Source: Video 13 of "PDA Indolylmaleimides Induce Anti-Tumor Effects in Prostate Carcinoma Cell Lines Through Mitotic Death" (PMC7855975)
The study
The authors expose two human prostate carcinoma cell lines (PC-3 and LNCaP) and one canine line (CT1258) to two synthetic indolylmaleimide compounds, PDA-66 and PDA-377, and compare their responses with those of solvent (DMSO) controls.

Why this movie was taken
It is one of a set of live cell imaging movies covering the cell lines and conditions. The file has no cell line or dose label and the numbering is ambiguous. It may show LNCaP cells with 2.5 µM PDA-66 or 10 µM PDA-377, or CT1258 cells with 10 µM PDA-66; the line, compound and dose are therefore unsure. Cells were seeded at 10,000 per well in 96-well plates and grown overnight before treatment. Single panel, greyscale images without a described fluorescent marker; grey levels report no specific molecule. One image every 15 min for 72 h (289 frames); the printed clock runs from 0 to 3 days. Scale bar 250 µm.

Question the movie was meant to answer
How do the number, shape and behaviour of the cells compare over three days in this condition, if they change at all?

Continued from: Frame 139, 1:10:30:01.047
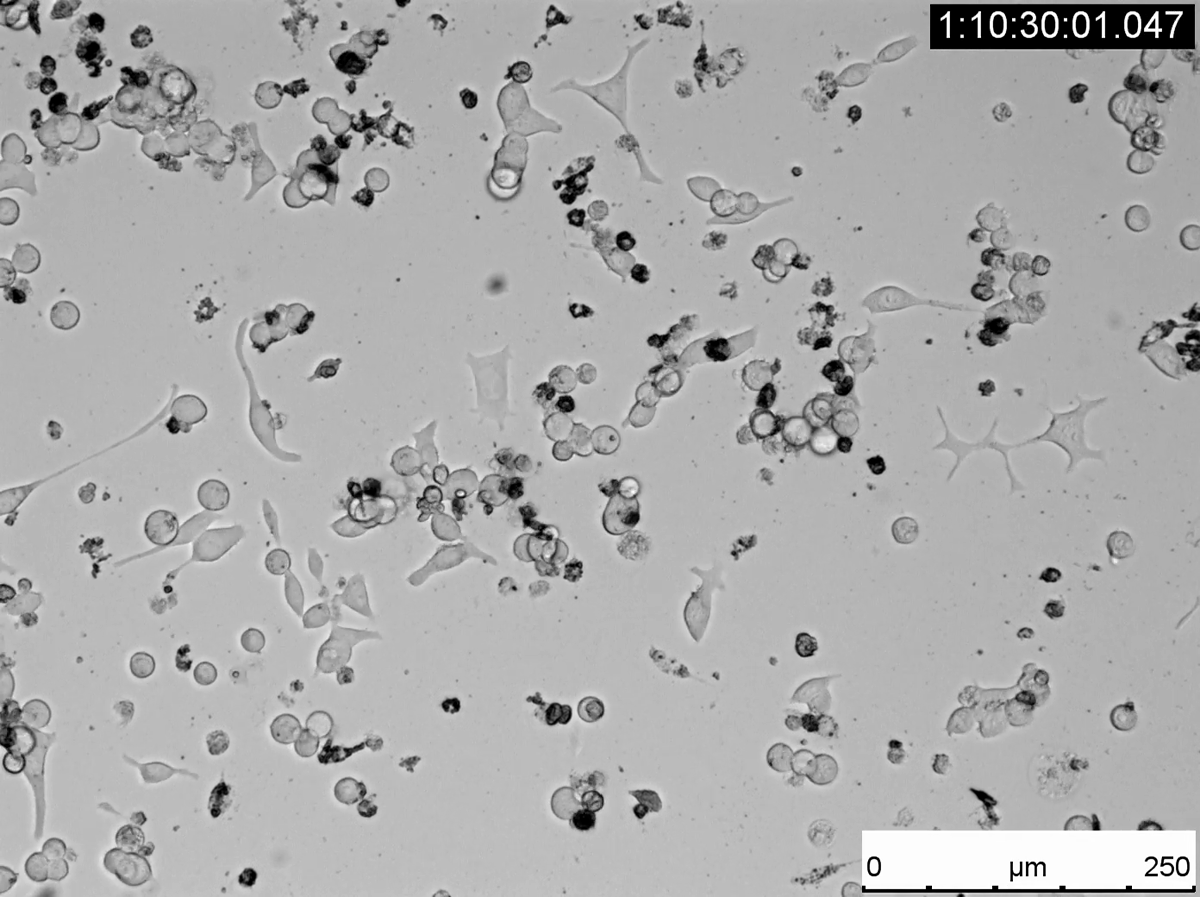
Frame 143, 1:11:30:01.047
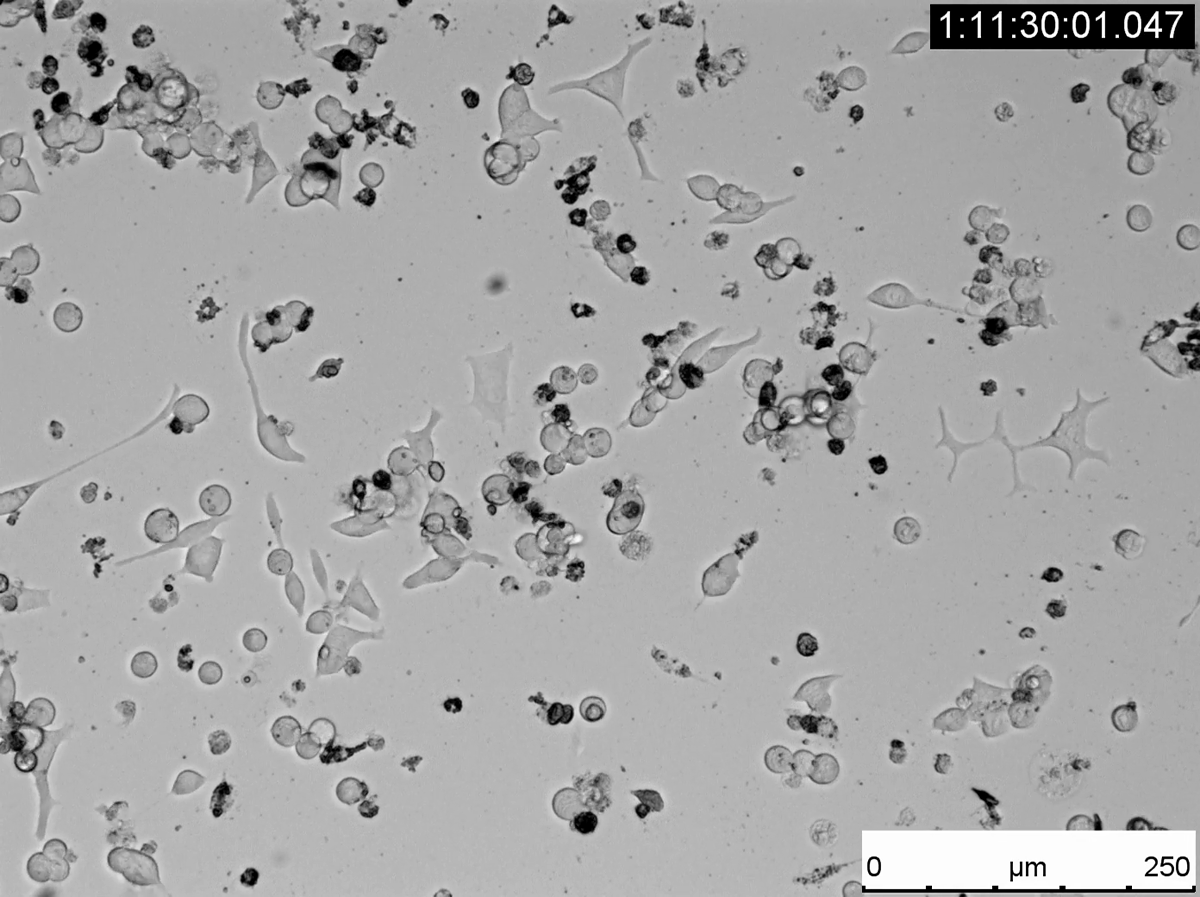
The surviving cells keep rebuilding and dropping their front ends, so motility persists while polarity stays unstable. Beneath the central group, the spindle cell with the branched process broadens that end by 35 h, then by 35.5 h has withdrawn it into a compact oval touching a dark dead fragment. At the upper right of the group, a thin cell stretches out beside another spindle within 15 min, with a dark corpse between them; it probably emerged from the adjoining chain rather than by division. Retraction continues elsewhere: a two-armed cell at lower left pulls into a lemon shape, and a joined pair near the top right separates as one cell rounds.

The thin sheet left of the group stays spread for the hour, so respreading can last. In the large round cell below the group, a dark body looks increasingly enclosed within the outline; corpse engulfment is possible, but overlap looks similar. Dying cells in the right-hand clump become pale and grainy, suggesting loss of membrane integrity. No clear division or growth appears.

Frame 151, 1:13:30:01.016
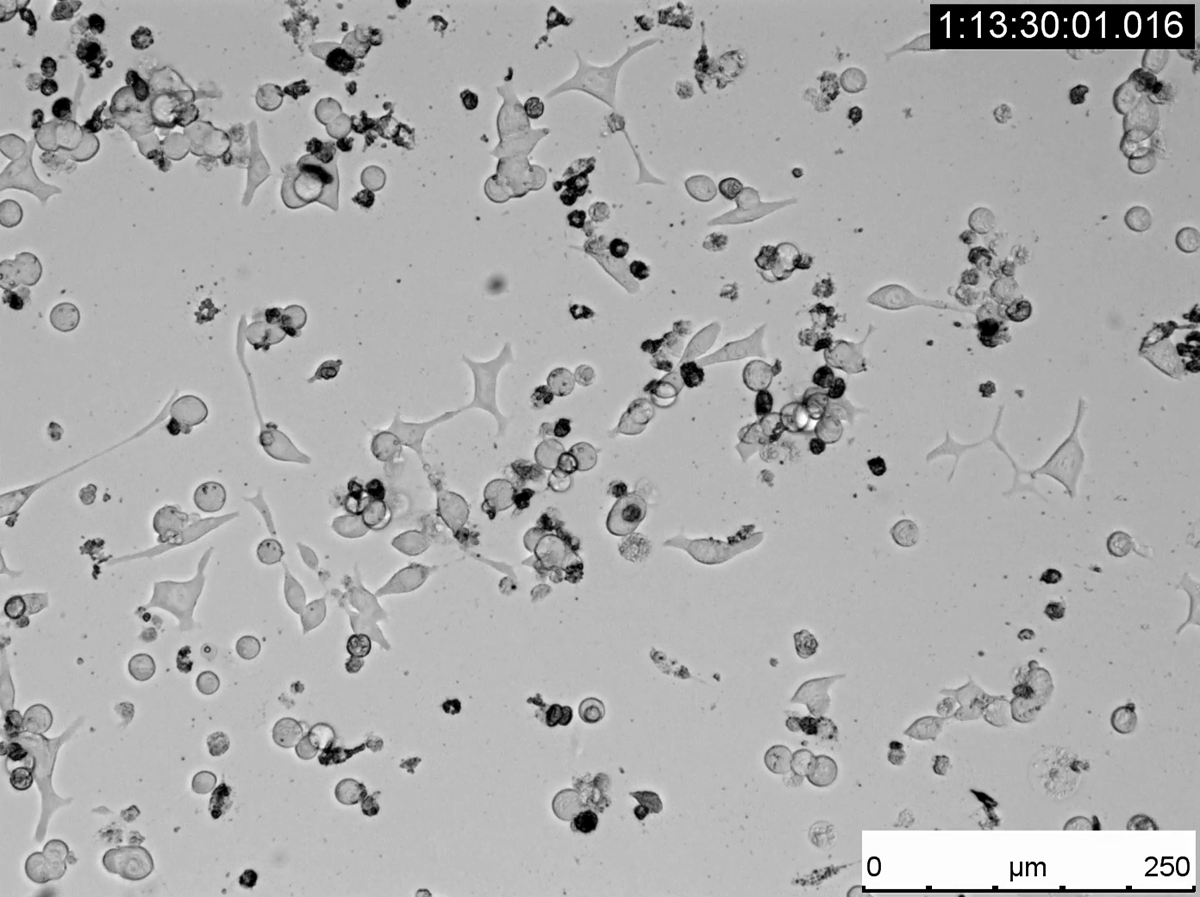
Apoptosis-like death is now running fast in single cells while immediate neighbours stay attached and motile. In the short chain above the central group, one round cell blebs at about 35.75 h and is a small dark sphere by 36.25 h, yet the spindle cell touching it stays spread. A cell in the round cluster of the central group blebs around 36.25 h and condenses by 36.75 h. Lower left, a flat cell appears to round and bleb within 15 min, then darken, so spread cells can die too. Blebbing followed by shrinkage fits caspase-driven actomyosin contraction, though no marker confirms it.

Survivors still remodel. The thin sheet narrows into a four-armed shape and meets a process from a neighbour by 37.5 h. Beneath the group, the compact oval stretches into a spindle again, carrying its dark fragment. The dark body stays inside the large round cell, making engulfment somewhat likelier. I see no clear division.

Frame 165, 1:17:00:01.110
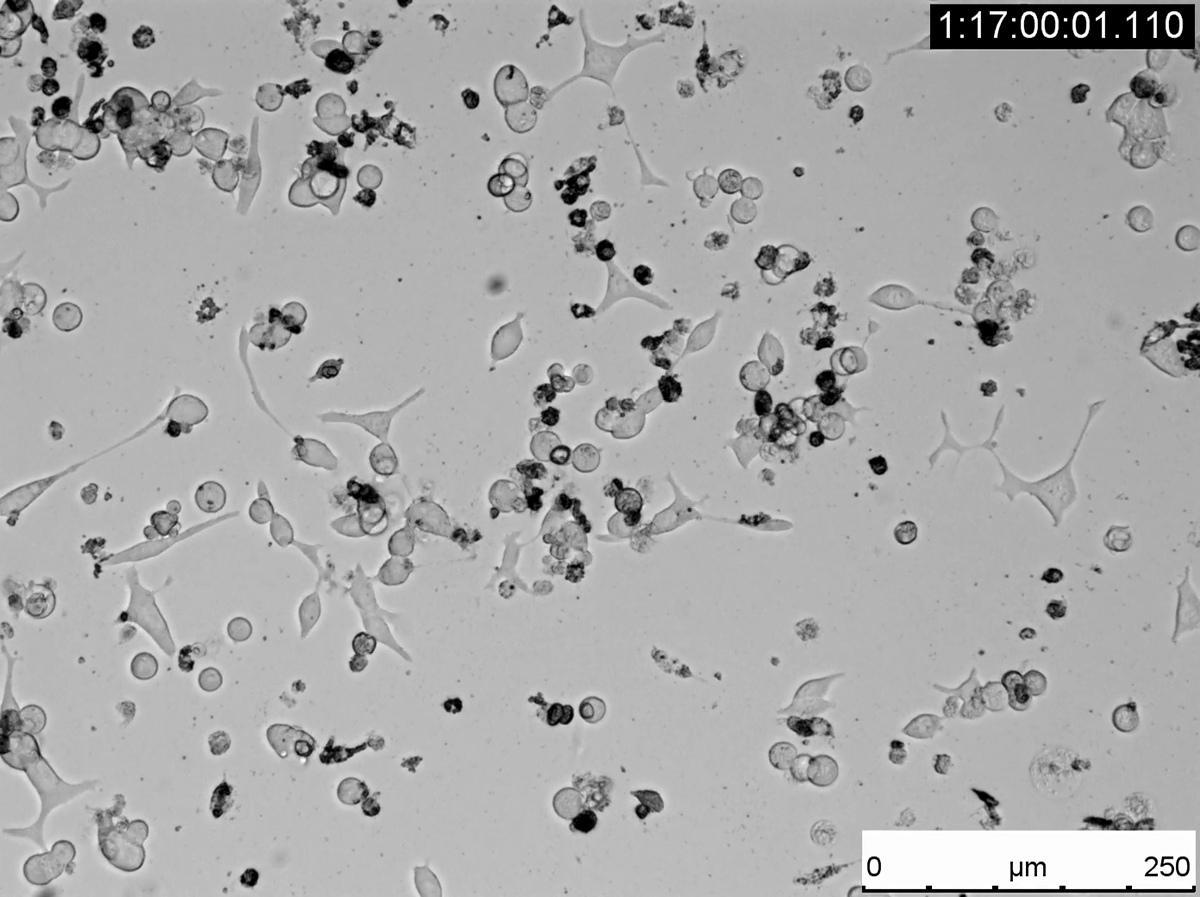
Tension is again winning over cell-cell and substrate contacts, yet freed cells quickly rebuild protrusions. The flat chain near the top centre balls up within 30 min and separates into two clusters. The lower one, which probably includes the spheres derived from the furrowed cell, stays smooth and lobed to about 39.75 h, blebs at 40–40.25 h, and by 40.5 h is a knot of distinct, dark-rimmed spheres. Blebbing first makes early injury likelier than simple rounding, so those products still have not spread. In the short chain above the central group, the spindle cell that had stayed attached beside its dying neighbour is round by about 38.75 h. Proximity to death could contribute, but it may be the same cycling.

The four-armed cell breaks its link, narrows to a lemon shape within about 2 h, and relocates, while its former partner grows long arms. Beneath the group, the spindle cell becomes star-shaped and crawls back toward the group, keeping a thin tether to the dark fragment.

In the large round cell, the dark body moves to the edge by 38 h, so overlap or surface attachment now seems likelier than the engulfment I favoured. I see no net growth.

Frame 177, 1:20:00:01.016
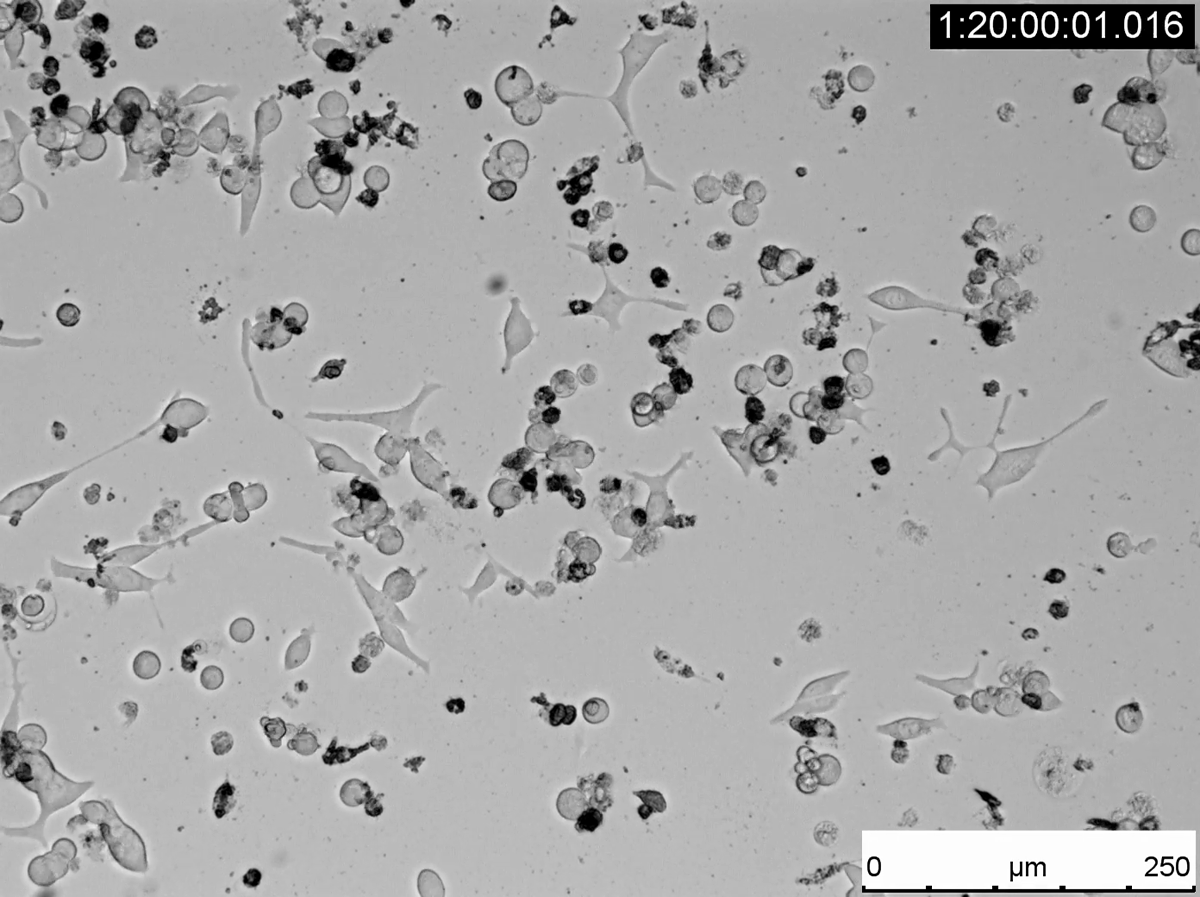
The cells remain divided between reversible contraction and damage. Two spindle cells near the central group, one among dark corpses and one in the right-hand clump, round up between 41.5 and 42 h and stay round. The isolated lemon-shaped cell spreads to a broad angular form at 42 h, is compact at 43 h, and is a tailed spindle again by 44 h. Its cortex and adhesions still work, but it holds no stable axis.

Beneath the group, the star-shaped cell gradually reels in its dark fragment by roughly 60 µm, probably through actomyosin shortening of the tether. A dark-rimmed neighbour gives way to pale granular material by 42 h, suggesting lysis.

In the top-centre cluster, one sphere shrinks and darkens beside a pale balloon, making injury likelier than simple rounding. A lower-right cluster suddenly gains bubble-like bodies by 44 h, fitting blebbing or membrane failure. A round pair on the left could be daughters, but a retracting neighbour explains it equally well; net growth is not evident.

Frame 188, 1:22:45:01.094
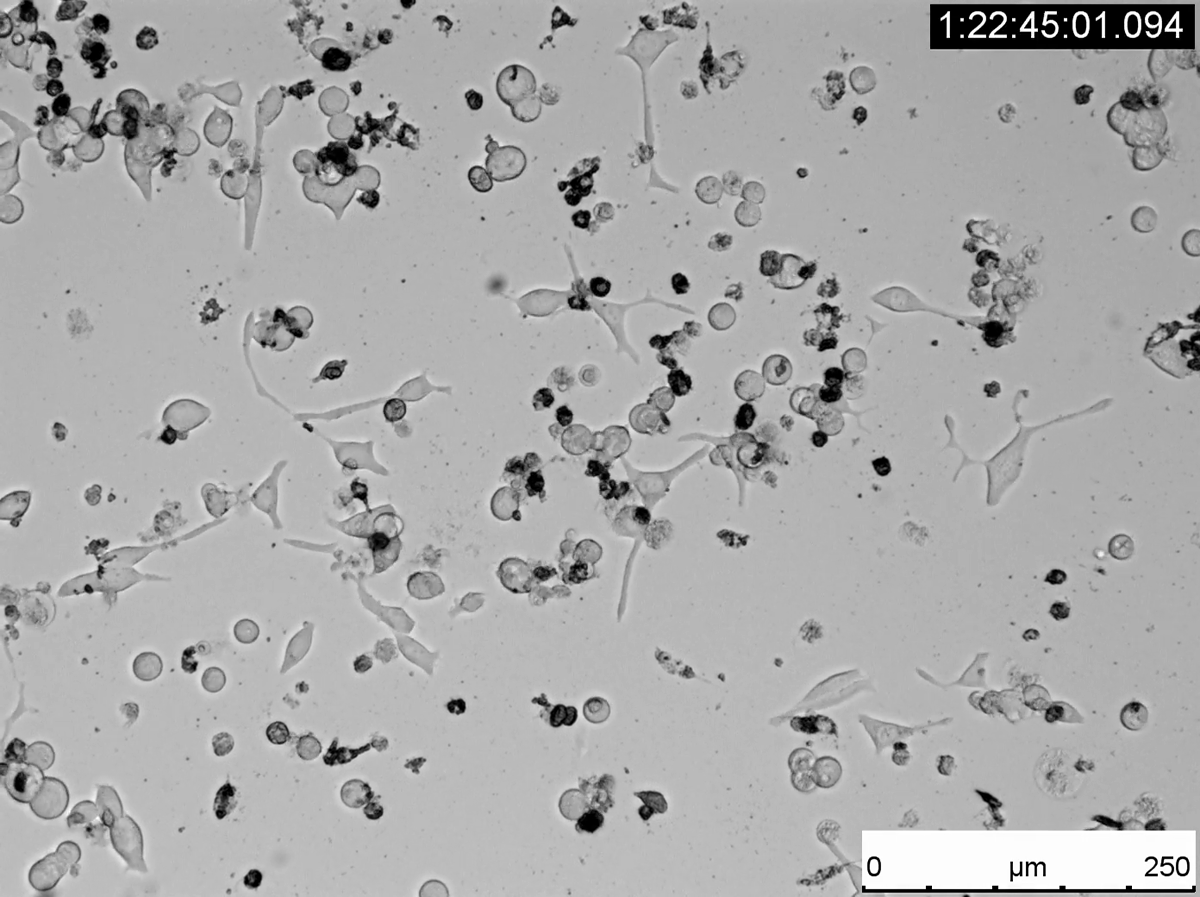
Surviving cells still change polarity within hours, while contraction cuts their links. The isolated spindle left of the short upper chain broadens into a triangle at 45 h, sprouts sideways, and by 46.25 h is a spindle roughly perpendicular to its first axis, then meets the four-armed neighbour. Such turning suggests competing protrusions, possibly with poor microtubule guidance.

At the left side of the central group, a spindle holding a dark fragment rounds between 45 and 45.5 h and recoils toward it. The star-shaped cell beneath the group apparently loses its fragment by 45 h and sends a long arm to the right-hand clump. Farther left, a thin bridge breaks and both cells become compact.

Under a long flat cell, a neighbour condenses to a dark-rimmed sphere by 45.5 h, probably apoptotic. The lower-right bubbles give way to smooth spheres, so reversible blebbing now seems likelier than the membrane failure I suggested. Two touching spheres in the central group look division-like, but overlapping cells were already there.

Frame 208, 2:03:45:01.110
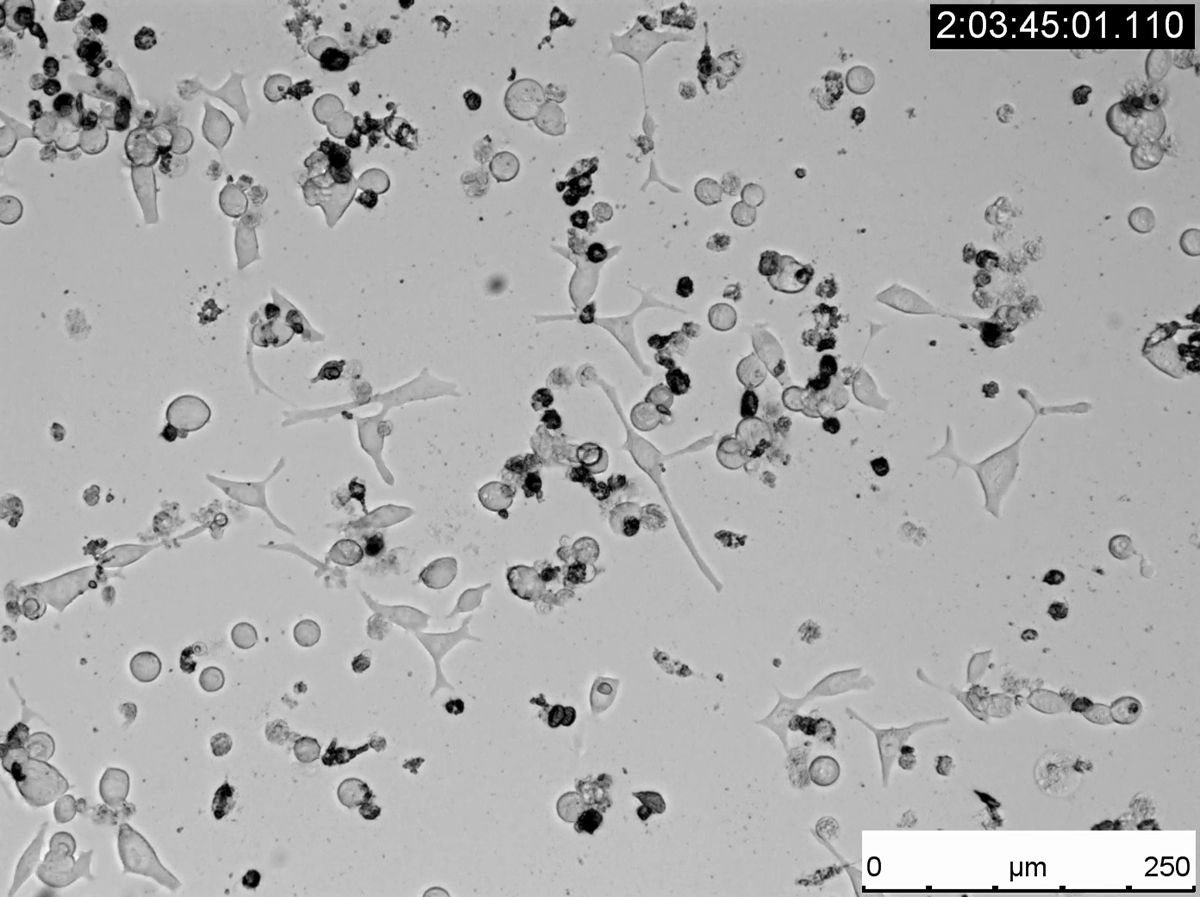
Surviving cells keep building long protrusions while condensed neighbours lose integrity. Beneath the central group, the star-shaped cell gives up its reach to the right-hand clump and by 51.75 h is a nearly bipolar spindle almost 200 µm long. Its lower process grows mainly from 49 h, although a tailed cell overlapped there earlier. Such length needs working adhesion and probably some microtubule support, so a complete loss of microtubules is unlikely in this cell.

The two touching spheres there do not become spread daughters: from about 50 h one turns dark-rimmed and the other ragged and granular, so my division-like reading weakens and death is likelier. The dark-rimmed sphere under the long flat cell turns pale and granular by 48.5 h, consistent with secondary necrosis, while the spindle touching it elongates.

Above the group, a spindle retracts, then turns upright by 51 h among corpses. Below it, a round cell flattens between 51 and 51.75 h. Net growth is not evident.

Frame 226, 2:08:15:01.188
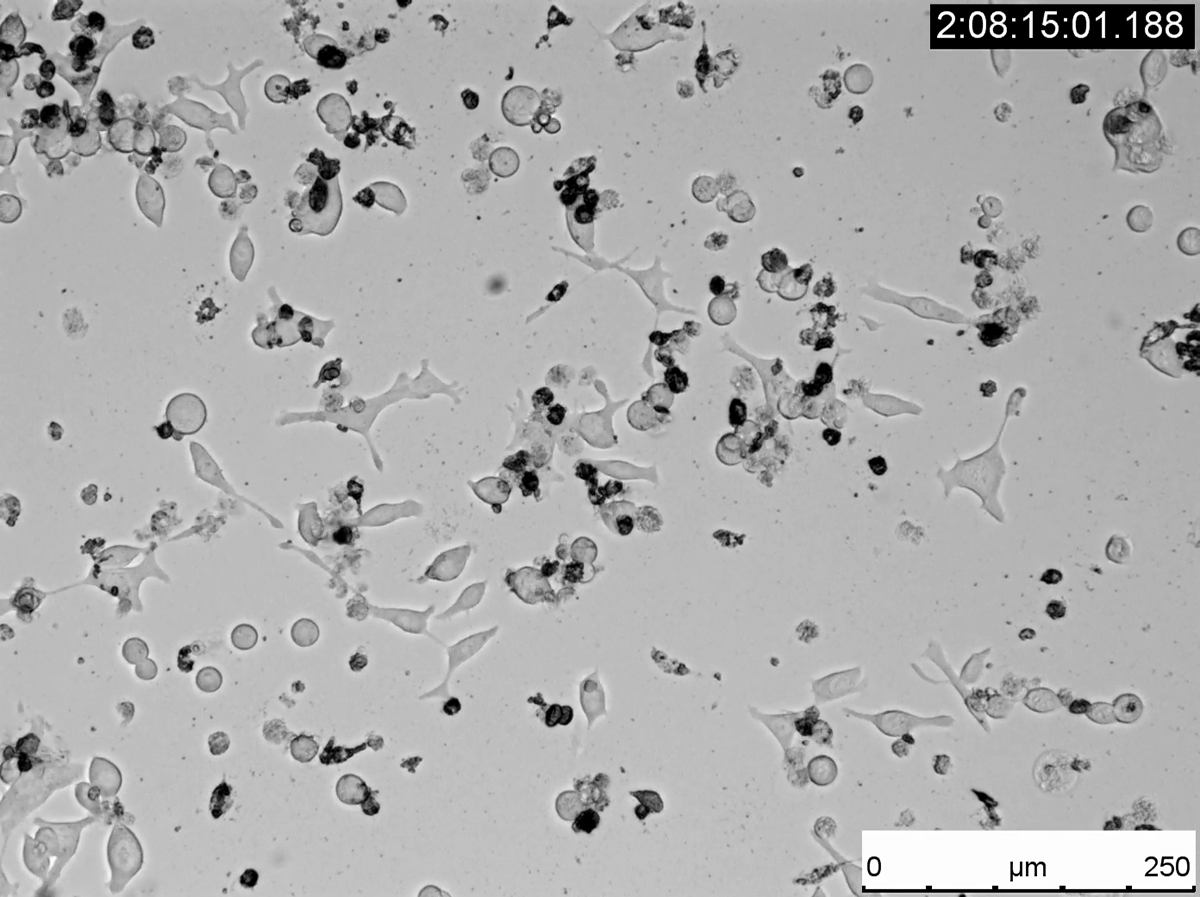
Surviving cells still dismantle extended shapes much faster than they build them. Beneath the central group, the nearly bipolar spindle keeps its long lower process until 54 h, but by 54.75 h it has drawn it in and its body is a compact oval near the upper anchor. Failure of distal adhesions under actomyosin tension would explain this recoil. A neighbour that spreads among the corpses separates to its right. Above the group, a dark body with a thin tail detaches and shifts away from its spindle neighbour by 54.75 h, perhaps dragged by attached living cytoplasm.

Contraction is not universal: left of the group, a branched cell becomes a long-tailed spindle, and the lower-left cluster spreads into broad sheets.

One isolated round cell below the central-left patch offers a second division-like event. It blebs from about 52.5 to 53.5 h, is a smooth sphere about 21 µm wide at 54.75 h, and 15 min later, at 55 h, is pinched into two touching spheres. They are unequal, about 18 and 15 µm, and together match the parent's volume. Asymmetric cytokinesis fits, as does a furrow formed without full mitosis; neither sphere has spread. Net growth is not evident.

